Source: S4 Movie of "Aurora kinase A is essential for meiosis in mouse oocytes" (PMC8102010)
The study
The authors delete Aurka only in mouse oocytes (Gdf9-Cre) and examine meiotic maturation in culture, including spindle building and chromosome segregation.

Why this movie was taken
It tests the role of the spindle assembly checkpoint in knockout (KO) oocytes. Three KO oocytes, all in 1 µM reversine (inhibits MPS1 kinase, needed to start checkpoint signalling), are side by side; the printed labels are the authors' group names. Top row: fluorescence, with H2B-mCherry (magenta, chromosomes), SiR-tubulin (green, microtubules) and securin-EGFP (grey, cytoplasmic; its destruction is a read-out of APC/C activity). Bottom row: apparently the same oocytes in transmitted light. Light-sheet imaging, maximum-intensity projections of 31 sections 2 µm apart, one frame every 10 min. Clock is h:min relative to nuclear envelope breakdown, from -00:10 to 12:30. Scale bar 10 µm.

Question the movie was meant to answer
With the checkpoint inhibited, what do the chromosomes, spindle, securin signal and cell shape do over time in KO oocytes, and do the three cells differ?

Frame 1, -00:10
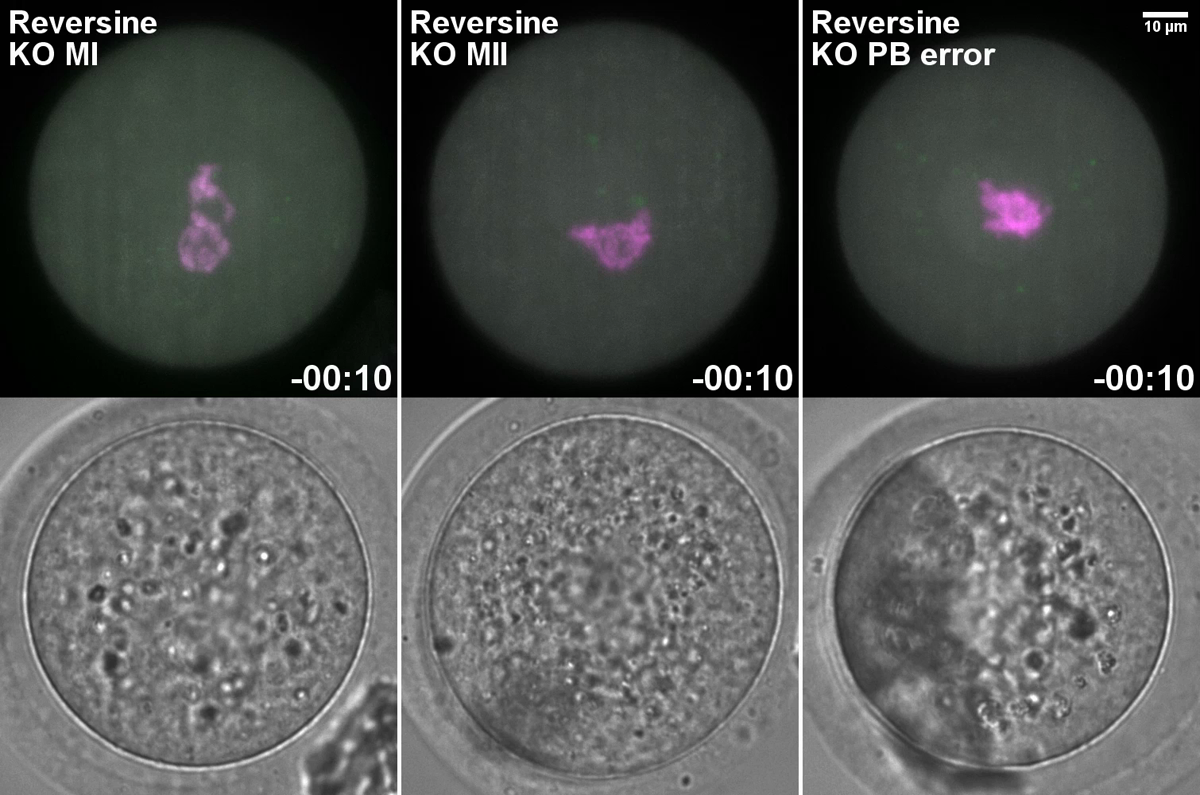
Each of these three mouse oocytes is a single large cell at the end of its prophase I arrest, about to enter meiosis I. After nuclear envelope breakdown, an oocyte normally builds a spindle without centrioles, from microtubules nucleated around acentriolar organizing centres (MTOCs) and near chromosomes, and AURKA is known to help activate and fragment those centres. Unattached kinetochores signal through MPS1 to restrain APC/C. Once that brake lifts, APC/C destroys securin and cyclin B1, separase cuts the cohesin holding bivalents together, and the cell sheds half its chromosomes in a small polar body. Here AURKA is missing and reversine disables the brake, so the test is whether APC/C switches on anyway, and whether chromosome separation and cytokinesis can follow without a proper spindle.

For now all three are at the same starting point. H2B marks condensing chromatin still gathered in one central region, and in the first two cells it curves around dark round spaces, probably nucleoli. SiR-tubulin shows only a few faint specks, perhaps MTOCs, and no spindle. Securin fills the cytoplasm, so it has not yet been degraded. The cells are round inside their zonae, with no polar body; the group names presumably refer to later outcomes.

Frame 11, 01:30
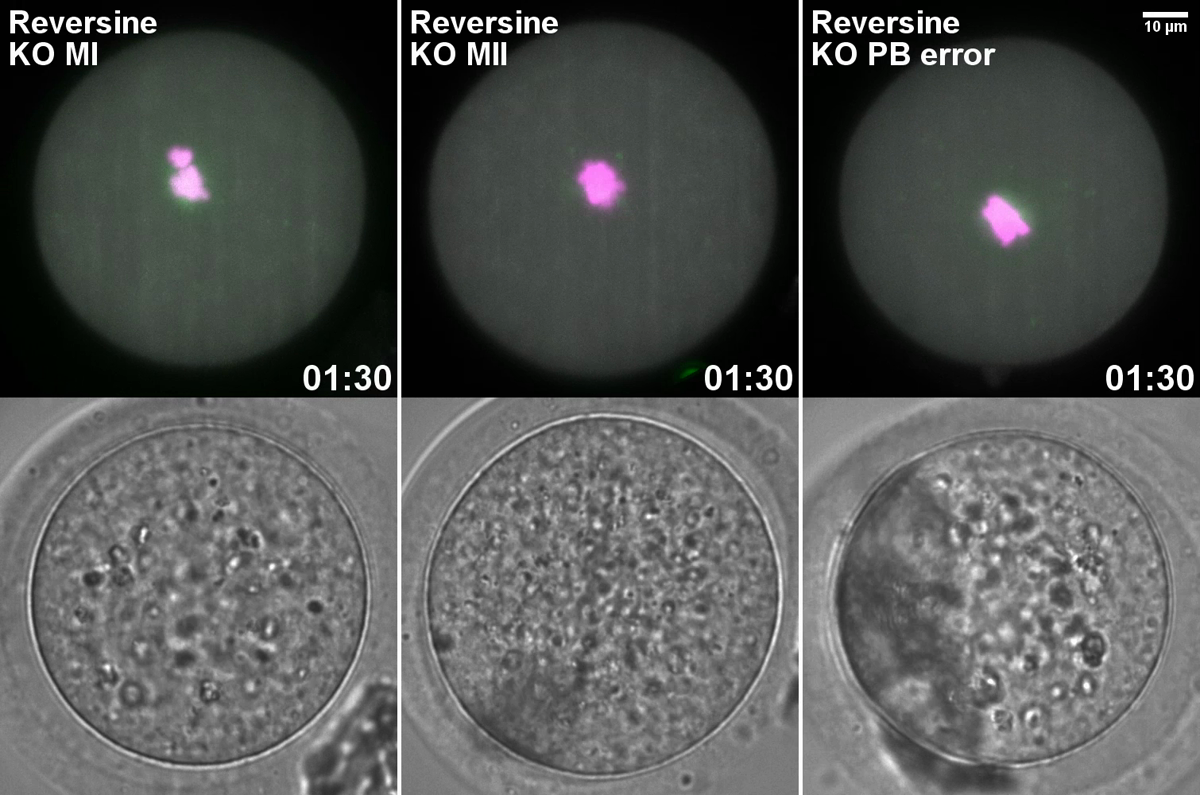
The nuclear envelope has broken down and the oocytes have condensed their bivalents and gathered them into one compact mass each, but none has yet built a recognisable spindle. The third oocyte's H2B-marked chromosomes are tightly clustered by 00:20. The second oocyte is slower, with loose clumps still distinguishable at 00:40 and a solid ball by 01:30. The first draws two clumps together by 00:20, but a small lobe stands out again at 01:30.

SiR-tubulin now overlaps the chromosomes in the first oocyte and, later, the third, with a faint fringe around them, and is barely detectable in the second. This suggests that microtubules are starting to assemble near chromatin, probably through the Ran-GTP pathway, while MTOCs remain weak without AURKA. Too few microtubules to push chromosomes outward could explain the tight clustering.

Securin shows no clear drop, so disabling the checkpoint has not produced immediate, detectable APC/C activity; cyclin B1–CDK1 probably still has to build up. The cells remain round.

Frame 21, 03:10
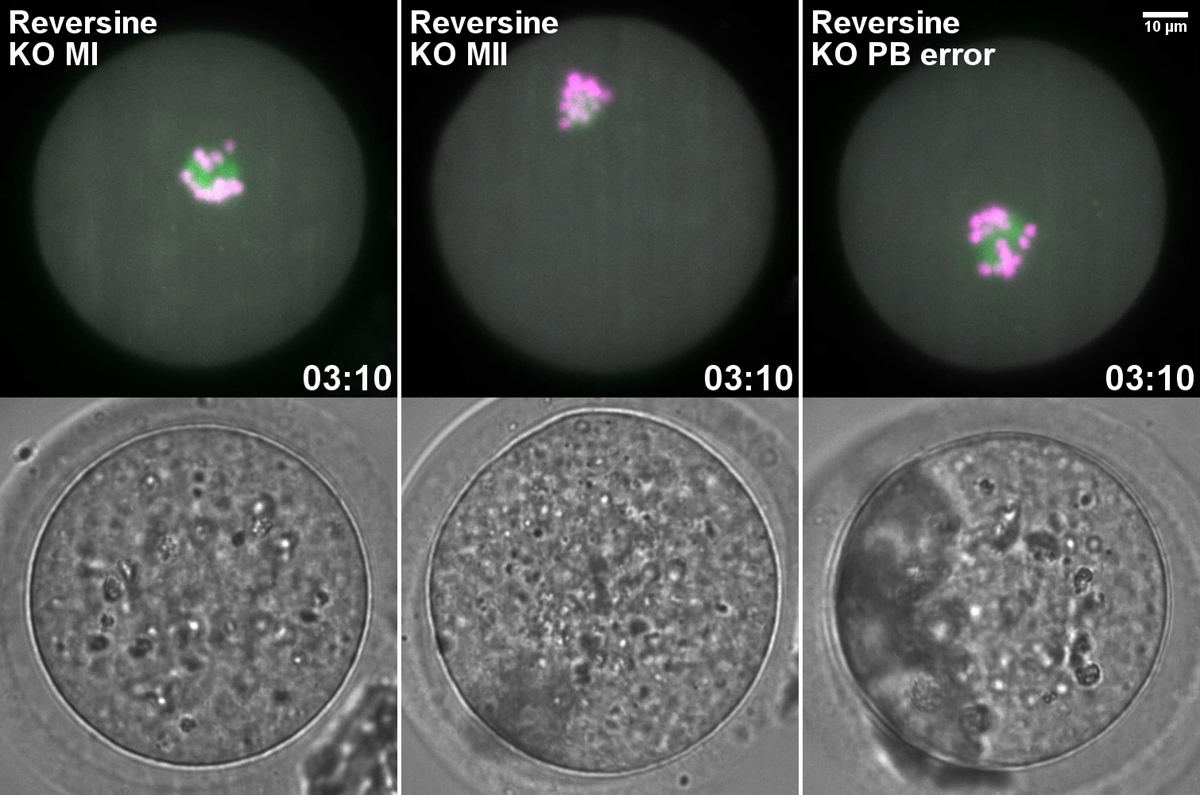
The oocytes now assemble enough microtubules to push their chromosomes apart. In the third and first, SiR-tubulin builds up into a small ball within the chromosome mass, and the H2B-marked clump opens over it until separate bodies, probably single bivalents, sit around its rim. This supports the earlier idea that tight clustering reflected too few microtubules. The third opens first, from about 02:20, and the first by 02:40; the second starts loosening only around 02:50 and has the weakest tubulin.

In other mouse oocytes, kinesins push chromosomes to the surface of such a ball before it becomes bipolar. Here none has elongated or formed two poles, probably because MTOCs lacking AURKA contribute poorly.

The second oocyte's chromosomes also moved about 25 µm off-centre toward the cortex, starting while tubulin was barely detectable, so cytoplasmic actin may be carrying them. Securin has stopped rising and has just begun to slip, by less than a tenth, in the second and third oocytes but not in the first, perhaps the first sign of APC/C activity. All three cells stay round and show no anaphase.

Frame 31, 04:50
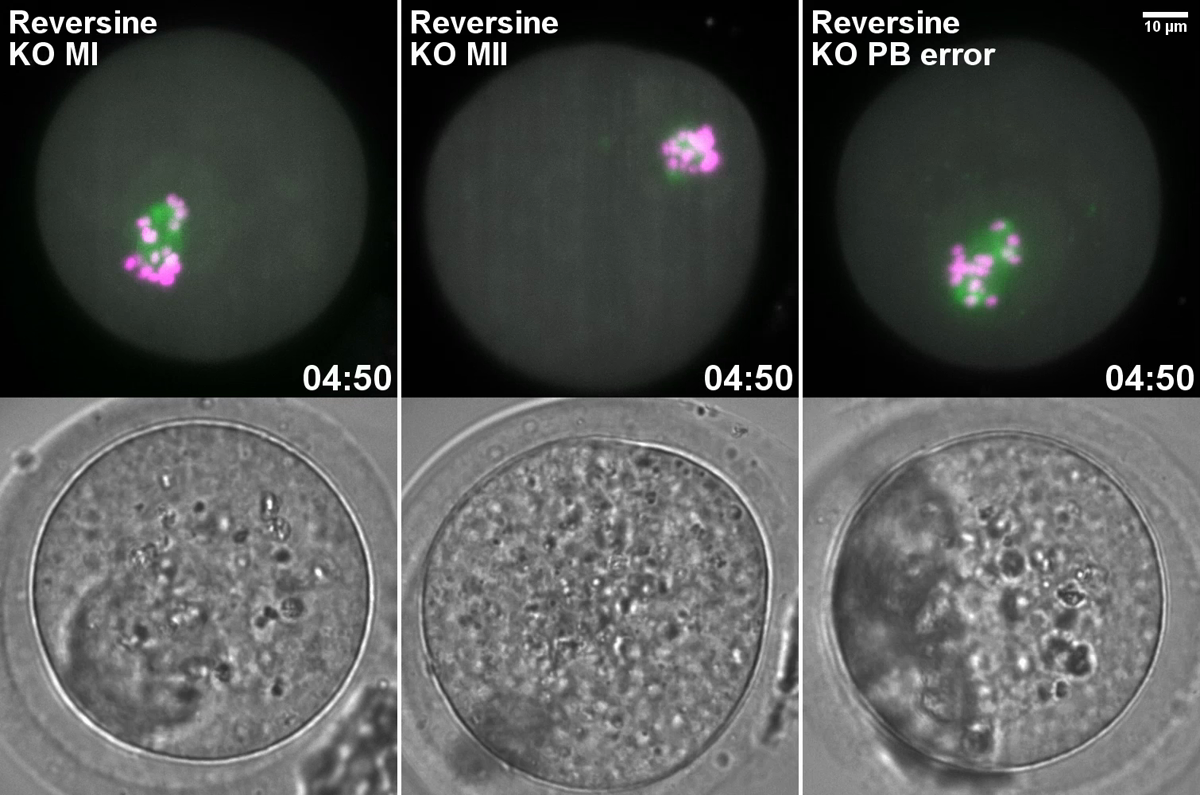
The first and third oocytes now convert their microtubule balls into short, irregular spindles, but neither lines its chromosomes up into a metaphase plate. The third stretches from about 04:20 and the first from about 04:30, with H2B-marked bodies strung along the SiR-tubulin. By 04:50 each has a larger and a smaller chromosome group at opposite ends. These could be misaligned bivalents pushed apart by elongation, or early separation without alignment; single chromosomes cannot be told from bivalents here.

Securin has fallen by about a fifth in the first and second and a third in the third oocyte. The study's KO oocyte without reversine barely dims by this time, so bleaching explains little: APC/C is switching on despite missing alignment, as expected when MPS1 cannot hold it back.

The first oocyte's spindle shifts toward the cortex after 04:20, perhaps carried by actin, and from 04:40 a dark-rimmed disc about 35 µm wide lies over it, probably the cell surface bulging toward the viewer. The second oocyte's chromosomes open partly around a weak tubulin core at 03:30–04:00, then regather while travelling along the cortex; rolling of the cell may contribute to both. Its outline flattens beside them, possibly because chromatin signals are remodelling cortical actin. No cell has formed a polar body.

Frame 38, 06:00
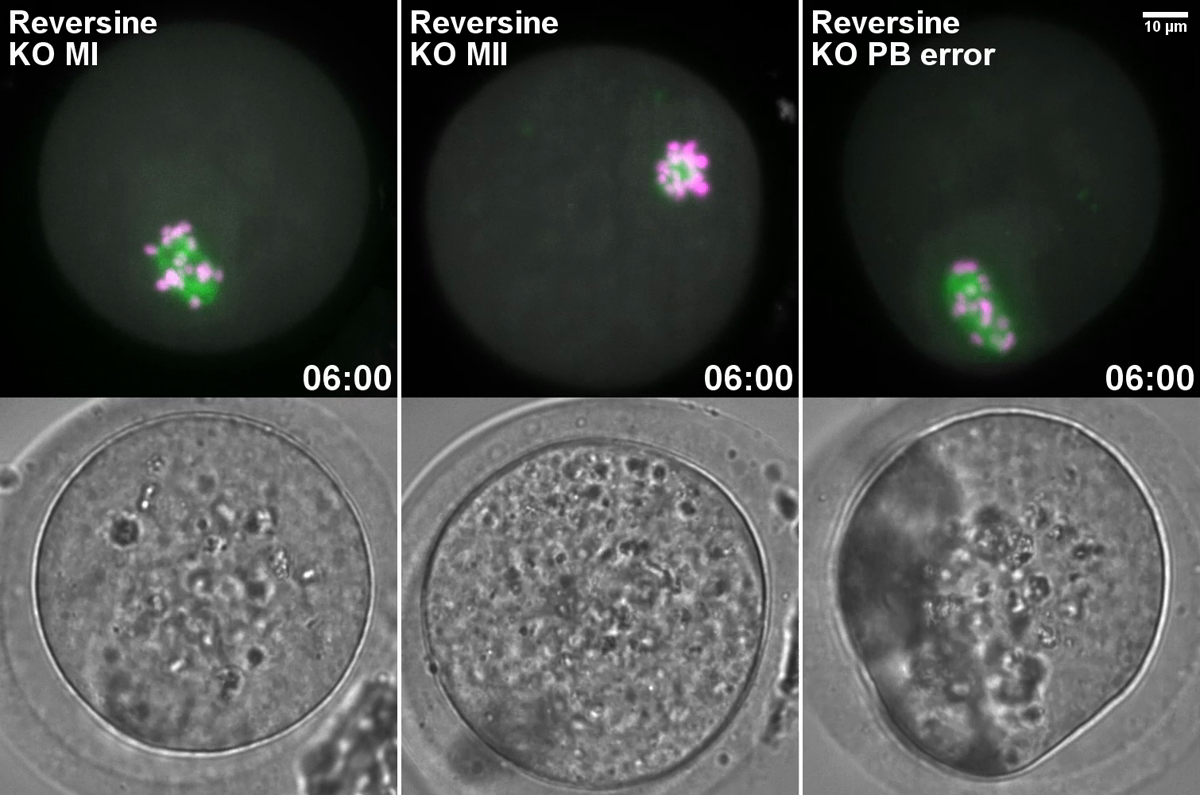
The first and third oocytes now attempt to exit meiosis I without ever having aligned their chromosomes. Their cytoplasmic securin falls further, to about 60% of its peak in the first and 45% in the third, as both spindles lengthen toward the cortex and the nearby cell surface bulges. In other mouse oocytes CDK1 inactivation drives the spindle into the cortex and makes it protrude, even when chromosomes cannot separate (PMC6168559), so partial loss of CDK1 activity is a plausible cause here. Bleaching is a minor part, because the study's KO oocyte without reversine keeps most of its securin.

Neither spindle pulls the chromosomes into two sets. H2B-marked bodies stay scattered along the SiR-tubulin, and the brighter cluster at the third spindle's cortical tip at 05:40 does not remain apart. The first oocyte's bulge, already rising at 04:40, comes into profile by 05:30 and is gone at 06:00, with its spindle shorter and drawn inward: polar body extrusion has aborted. The third stays pear-shaped, its shortened spindle still in the protrusion. Probably the spindle cannot hold its poles apart or position a stable contractile ring.

The second oocyte lags, although its securin falls at much the same pace as the first's: by 05:50 its chromosomes open again into a rosette around a tubulin core. Its flattened side rounds up again, so that flattening was transient.

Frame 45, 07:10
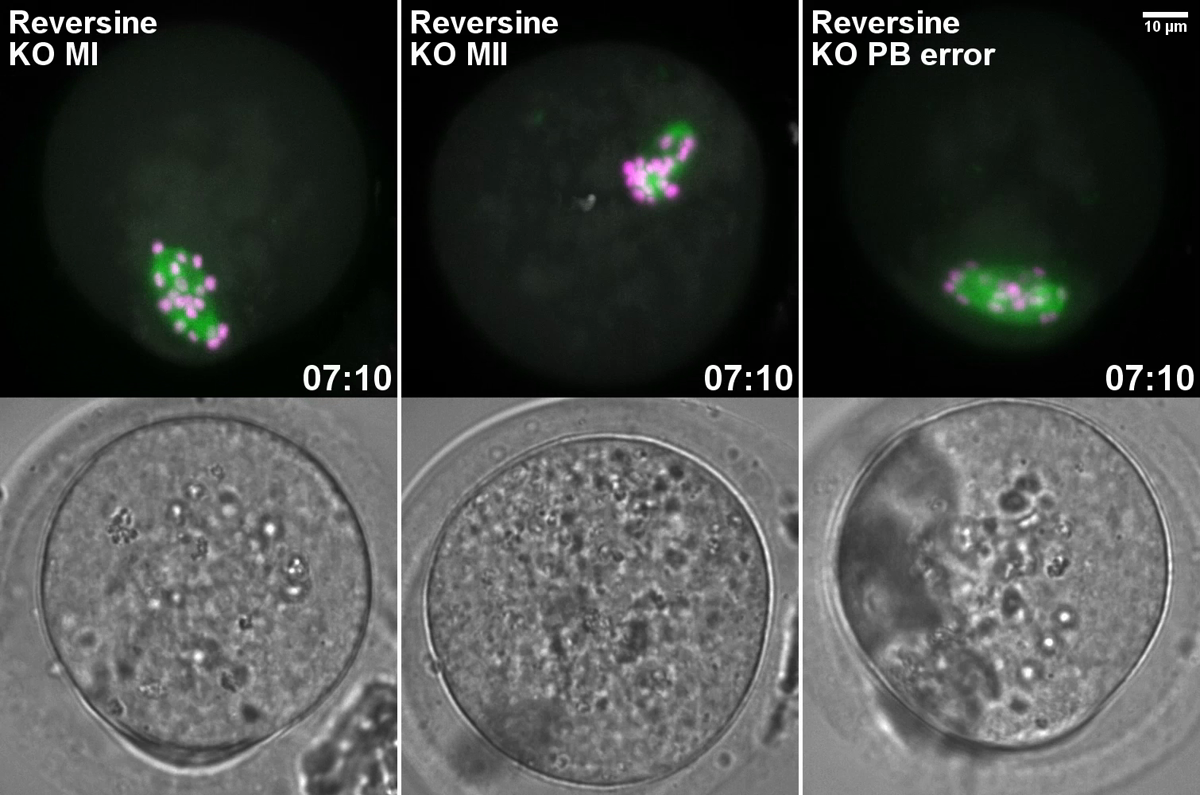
The first oocyte makes a second attempt at a polar body, so the abort at 06:00 was not final. Its spindle lengthens from about 06:20 and reaches the cortex, with H2B-marked chromosomes at its outer tip, and the surface beside it bulges at 07:00–07:10. Its securin has fallen further, consistent with continued APC/C activity, yet chromosomes remain strewn along the whole spindle.

The third oocyte loses its protrusion as its spindle swings, by 06:10, from pointing at the cortex to lying along it, and the cell rounds up. The two chromosome clusters seen around 06:10–06:20 merge again, and the spindle has re-lengthened by 07:10 with chromosomes throughout. Weak poles probably leave it poorly anchored and unable to hold separated sets apart.

The second oocyte now breaks its rosette into an elongated, lopsided spindle from about 06:20, with a larger chromosome group inward and a smaller one cortexward, still connected. It shows no plate and no bulge, so this may be misaligned bivalents or the beginning of anaphase.

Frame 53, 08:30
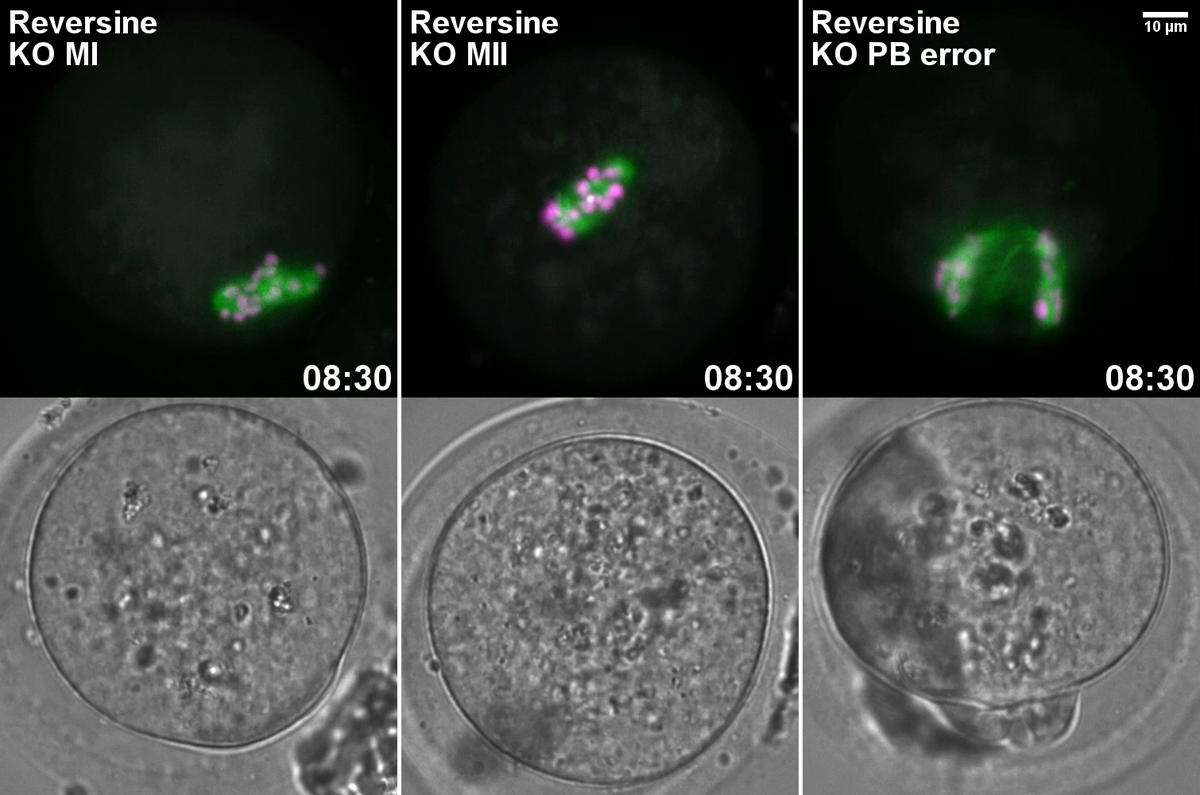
The third oocyte now enters a genuine anaphase-like separation, the first in this movie, but with its spindle in the wrong orientation. Its spindle lies along the cortex until 08:10, splits into two tubulin-rich halves by 08:20, and at 08:30 holds two well-separated H2B-marked sets joined by microtubules arching away from the surface. A broad protrusion pinches outward at that moment beneath the separated spindle; in projection the cortical end of one set already overlaps it, while most of both sets lies in the egg. In normal oocytes one spindle end faces the cortex, so a single set enters the polar body; here midzone and chromatin signals probably recruit contraction at a site that could trap both sets or neither.

The first oocyte aborts its second attempt: its spindle swings parallel to the cortex, the bulge flattens by about 08:00, and chromosomes stay scattered.

The second oocyte's spindle becomes more regular and drifts inward to near the cell centre, without a bulge, and its chromosomes remain spread along it. Securin is down to about a sixth of its peak in the third, but only to about a quarter in the second and slightly more in the first, where the fall is levelling off. The one cell in anaphase thus has the least securin, so incomplete APC/C activity could be delaying the others.

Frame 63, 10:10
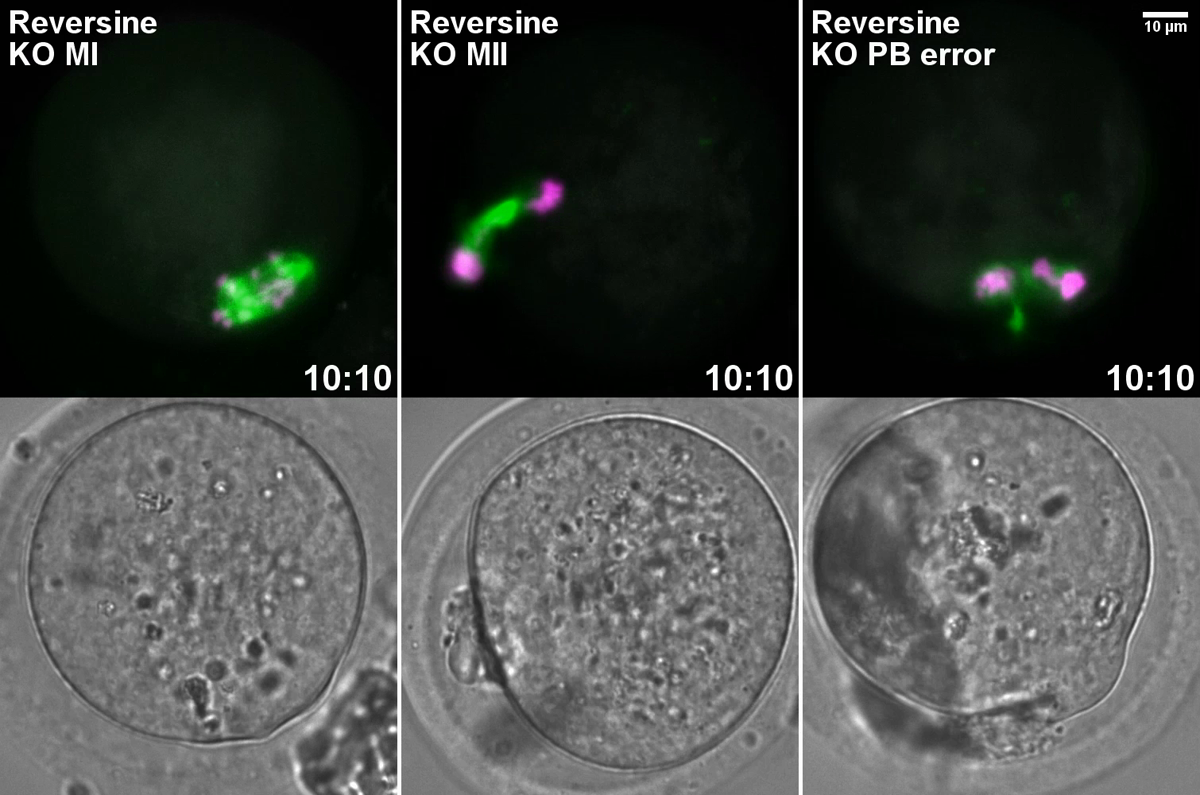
The second oocyte, slowest throughout, becomes the only one to place a separated chromosome set in a polar body. Its spindle, near the cell centre at 08:30, moves roughly 20 µm to the cortex on the far side by 09:10 while shortening, or tilting toward the viewer. It splits into two H2B-marked sets by 09:20 as securin makes a last drop to about a seventh of its peak, and elongates as the surface pinches. By 10:10 one set lies in the polar body and the other in the egg, joined by a narrow microtubule bundle that probably passes through the ring. Its lopsided chromosome groups at 07:10 were therefore probably misalignment, not anaphase. Separation says nothing yet about equal segregation.

The third oocyte's protrusion widens into two lobes, and between 08:40 and 09:20 parts of both chromosome sets project over it, so it nearly takes in both. The ring instead seems to close on the midzone from the side: the microtubules bend into a V with a stalk into the protrusion, and as the membrane advances beneath them both sets end up on the egg side, drawing closer by 10:10. The shrunken protrusion probably contains no chromosomes.

The first oocyte's spindle gains microtubules and broadens, but its chromosomes stay scattered. Its securin has levelled off at over a quarter of its peak, about twice the level at which the other two separated chromosomes, so incomplete APC/C activity may hold it back.

